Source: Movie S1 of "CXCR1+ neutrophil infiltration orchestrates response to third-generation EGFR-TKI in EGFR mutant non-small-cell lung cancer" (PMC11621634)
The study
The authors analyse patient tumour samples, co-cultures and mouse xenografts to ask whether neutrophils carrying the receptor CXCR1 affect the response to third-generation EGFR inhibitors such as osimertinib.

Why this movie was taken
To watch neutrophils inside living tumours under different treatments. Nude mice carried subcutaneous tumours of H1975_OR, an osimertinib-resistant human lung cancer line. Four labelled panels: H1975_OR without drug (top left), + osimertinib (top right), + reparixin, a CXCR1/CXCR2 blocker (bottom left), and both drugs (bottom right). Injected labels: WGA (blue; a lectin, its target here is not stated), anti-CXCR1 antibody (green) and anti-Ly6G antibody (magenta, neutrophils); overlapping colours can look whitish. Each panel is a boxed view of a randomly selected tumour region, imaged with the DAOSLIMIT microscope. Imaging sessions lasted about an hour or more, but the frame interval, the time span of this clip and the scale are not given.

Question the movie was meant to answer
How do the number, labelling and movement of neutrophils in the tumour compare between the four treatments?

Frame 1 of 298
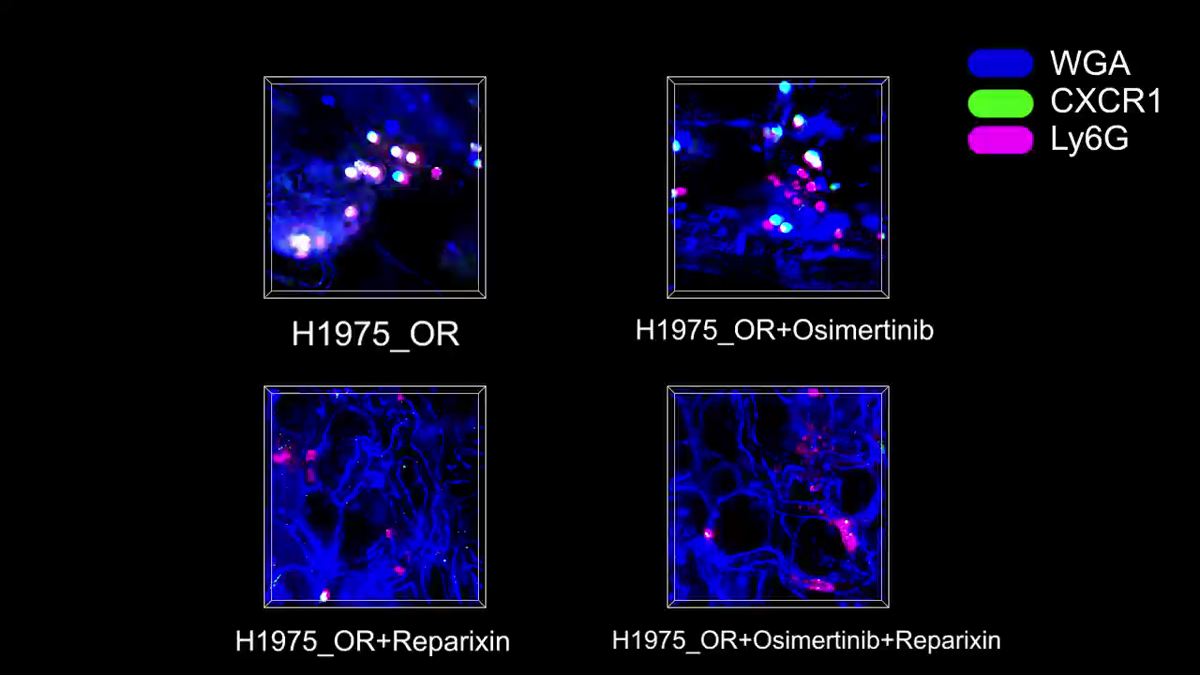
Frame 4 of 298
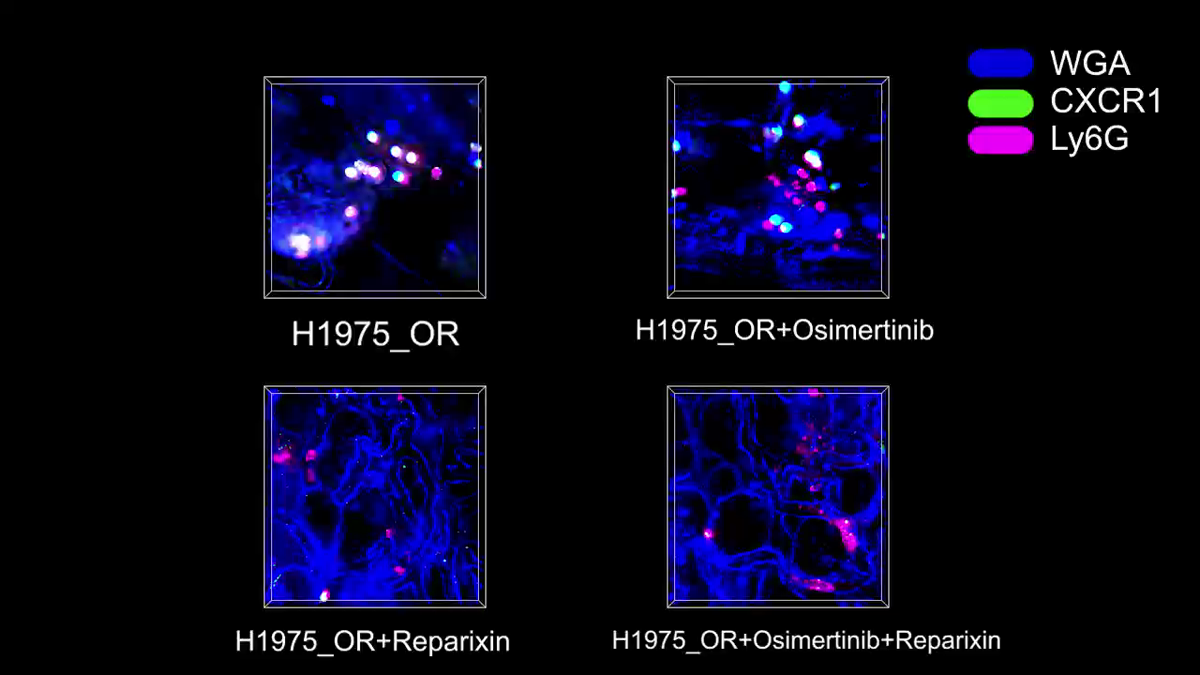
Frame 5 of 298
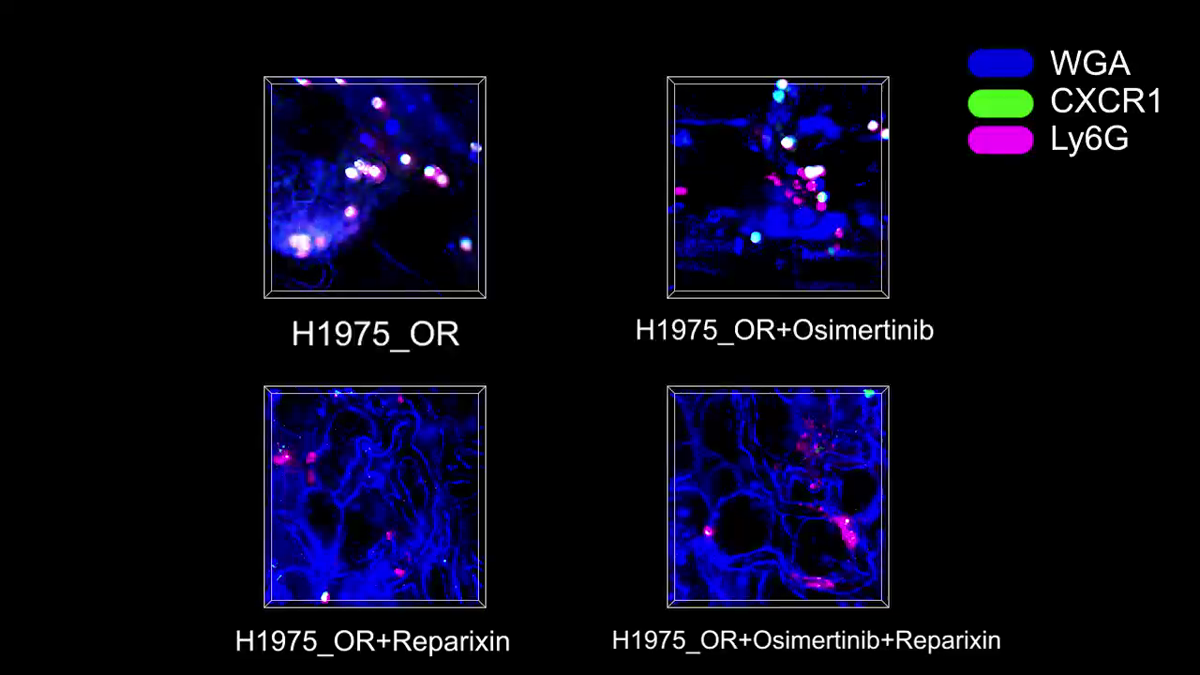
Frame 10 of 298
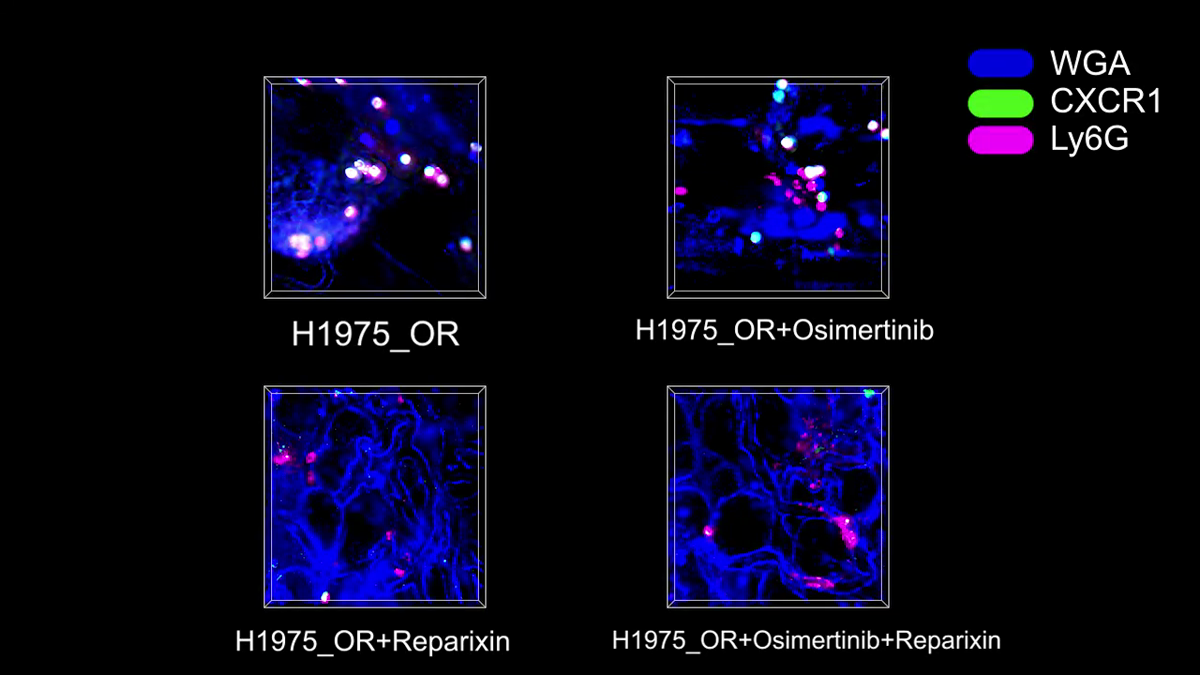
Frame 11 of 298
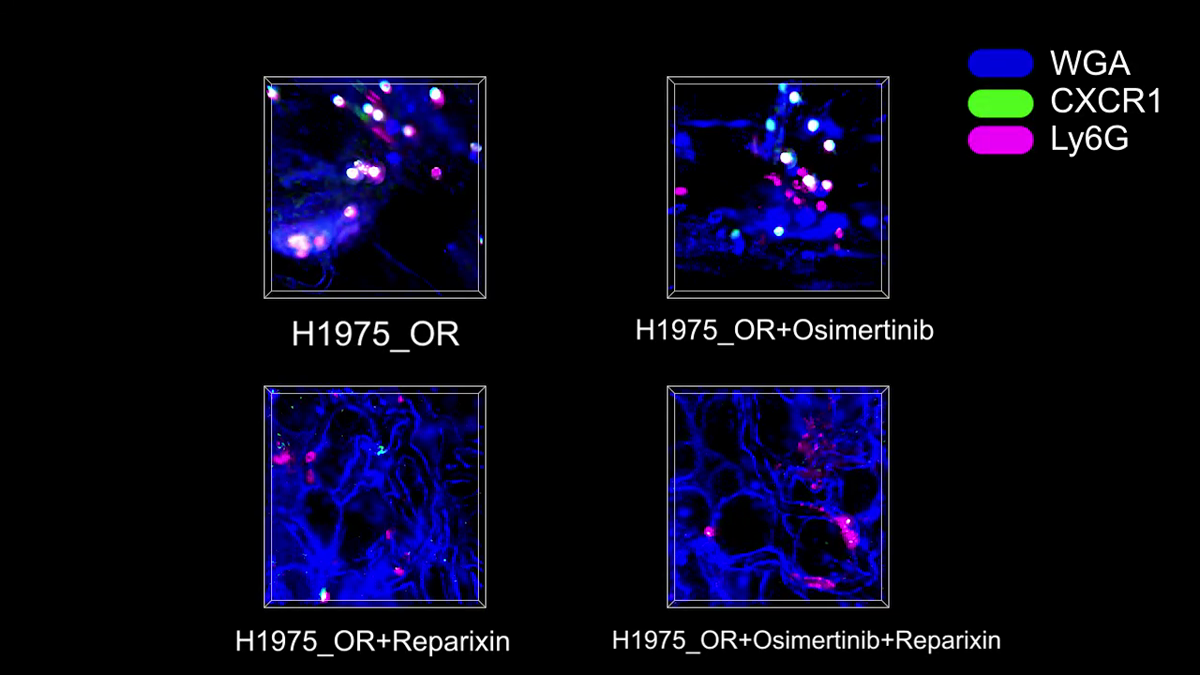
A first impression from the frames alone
Neutrophils repeatedly assemble and release at one fixed site. Seen: double-positive cells pack around an anchored cell (77), string into a row (102), dwindle (111), regroup (128-153), and go through further clump and row phases up to 298. The same place and a retained cell recur each time. Inference: this fits a vessel narrowing or adhesive patch that plugs and clears, or relay recruitment followed by dispersal. In other tissues, LTB4-driven swarming produces clusters, but repeated release from a site retaining an anchor is not usually emphasised. The linear release phase favours a vessel.

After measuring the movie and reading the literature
Neutrophils pile up and clear beside fixed cell
In one untreated mouse tumour, neutrophils passing along what looks like a curved blood vessel pile up beside one fixed neutrophil and thin out again, but the pile shrank clearly only twice before the end and no more regularly than chance arrivals and departures would give.

Three things cannot be tested in this movie: whether the cells are inside a vessel, at what depth they lie, and what holds them. What follows is about one site, in one of eight panels over the two movies.

In the untreated H1975_OR panel most double-positive neutrophils are passing through. Summed over the movie they fill a curved band with a sharp lower-left edge. The 298 frames hold 55 time points, and between two of them a stream cell is re-found within 4 px in 23 of 244 cases. The two colours of moving cells are displaced along an axis that turns with the band. I infer colours taken in sequence and movement along a curved vessel, but fixed cells also show some displacement, in one case 1.8 px, so this is supporting evidence only.

At the inner bend sits a Ly6G-bright cell present in all 55 time points. Cells beside it, other than residents, are re-found in 72 of 153 cases, against 13% by chance. Of 85 tracks, 27 last two time points or more, and 58 are seen once. The disc on its left is occupied half the time, while none of 42 discs along the stream exceeds 0.11. Holding at this site is therefore real, though partial.

The count ranges from 2 to 7. It is low at frames 43-58 and 105-114 and again at the end, and high at 77-98, 121-126 and roughly 143-258. The reader's sequence of clump, row, dwindling and regrouping is there. "Repeatedly" rests on two clearings followed by regrowth. Their timing is no more regular than slow noise (p=0.52), and the variance fits independent arrival with holding (p=0.70). Neither plug-and-clear nor relay is needed.

I looked for a trade-off between held and passing cells. Counts suggest one (rho -0.49), but area against area does not reach significance (p 0.06-0.18), so I do not claim it. Persistence alone is also not special: a static lower-left cluster outside the stream shows more of it. One isolated fixed cell in the stream gathers no neighbours, and Movie S2 shows no pile that builds and clears.

The paper prints this clump in Fig. 6i without comment. Capture by adherent neutrophils, strings along flow and reused wall sites are known elsewhere. I call it a tumour example of a known kind. Plasma dye with selectin and integrin blockade would decide its cause.

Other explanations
1. Random traffic projected through the area with no holding (4%). Against: 72 of 153 versus 23 of 244 re-found, chance 13% and 4%; 0 of 42 stream discs match the site's occupancy. Random arrival with holding is not a rival; it is what the best reading predicts and fits (p=0.70).
2. A narrowing that plugs and clears (10%). For: 2 clearings and some rows. Against: the band is many cells wide and traffic continues; no rhythm; the inverse relation fails in area. Perfusion was not imaged.
3. Relay or LTB4-type swarming (9%). For: cells gather round one cell. Against: variance is not above independent arrival. Signalling untested.
4. Extravasation hotspot (9%). For: one site reused; a Ly6G-only cell appears just below it during t27-36. Against: no cell was tracked across.
5. Clumping caused by injected anti-Ly6G, anti-CXCR1 or lectin, or by surgery (8%, may coexist). No label-free control.

Internal controls: one isolated fixed cell in the stream (x=181, y=105) has no excess neighbours (ratio 0.7). Fixed cells in the S1 osimertinib panel have ratios 0.3-2.1; their high persistence values (up to 0.83) come from neighbouring fixed cells and so do not discriminate. High ratios in the S1 double-drug panel (23-58) also come from adjacent fixed cells.

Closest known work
Nearest: PMC8113856 (opened), a review: rolling or arrested neutrophils capture others through L-selectin and PSGL-1, giving strings aligned with flow. Same: gathering at an adherent cell, rows. Differs: sickle-cell and flow-chamber setting. Left as new: the setting, one tumour site that fills and thins more than once beside a retained cell; the mechanism there is not shown.

PMC5437312 (opened): L-selectin mutant neutrophils form unstable aggregates and more secondary tethers. Same: reversible contact. Differs: mutant, no fixed tumour site. It cites Eriksson 2001 (PMC2193449, not openable) on secondary capture in vivo, which may be closer.

PMC6456621 (opened): neutrophils reuse endothelial hotspots. Same: one site reused. Differs: crossing the wall.

PMC8089477 (opened): neutrophil clusters grow in lung microvessels as circulating cells stop. Differs: bacterial challenge, enlargement not release.

PMC6527602 (opened): review of secondary tethering. PMC10674452 (opened): tumour intravital neutrophils and nanoparticles; no such clumps in passages read.

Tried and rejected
- First crop missed the panel; redone.
- First blob counter returned zeros through a filter setting; fixed in a check.
- A lower change threshold split held frames; the 54-change list of a check was used.
- Periodic clumping: not above noise.
- Inverse link between site and stream: suggestive in counts, fails area against area; withdrawn as evidence.
- Persistence as a sign of capture by itself: fixed neighbours give it too.
- A fixed cell being sufficient: one isolated fixed cell in the stream gathers none.
- Upstream or downstream packing: left open.
- Depth from halos: not used; may be a reconstruction artefact.

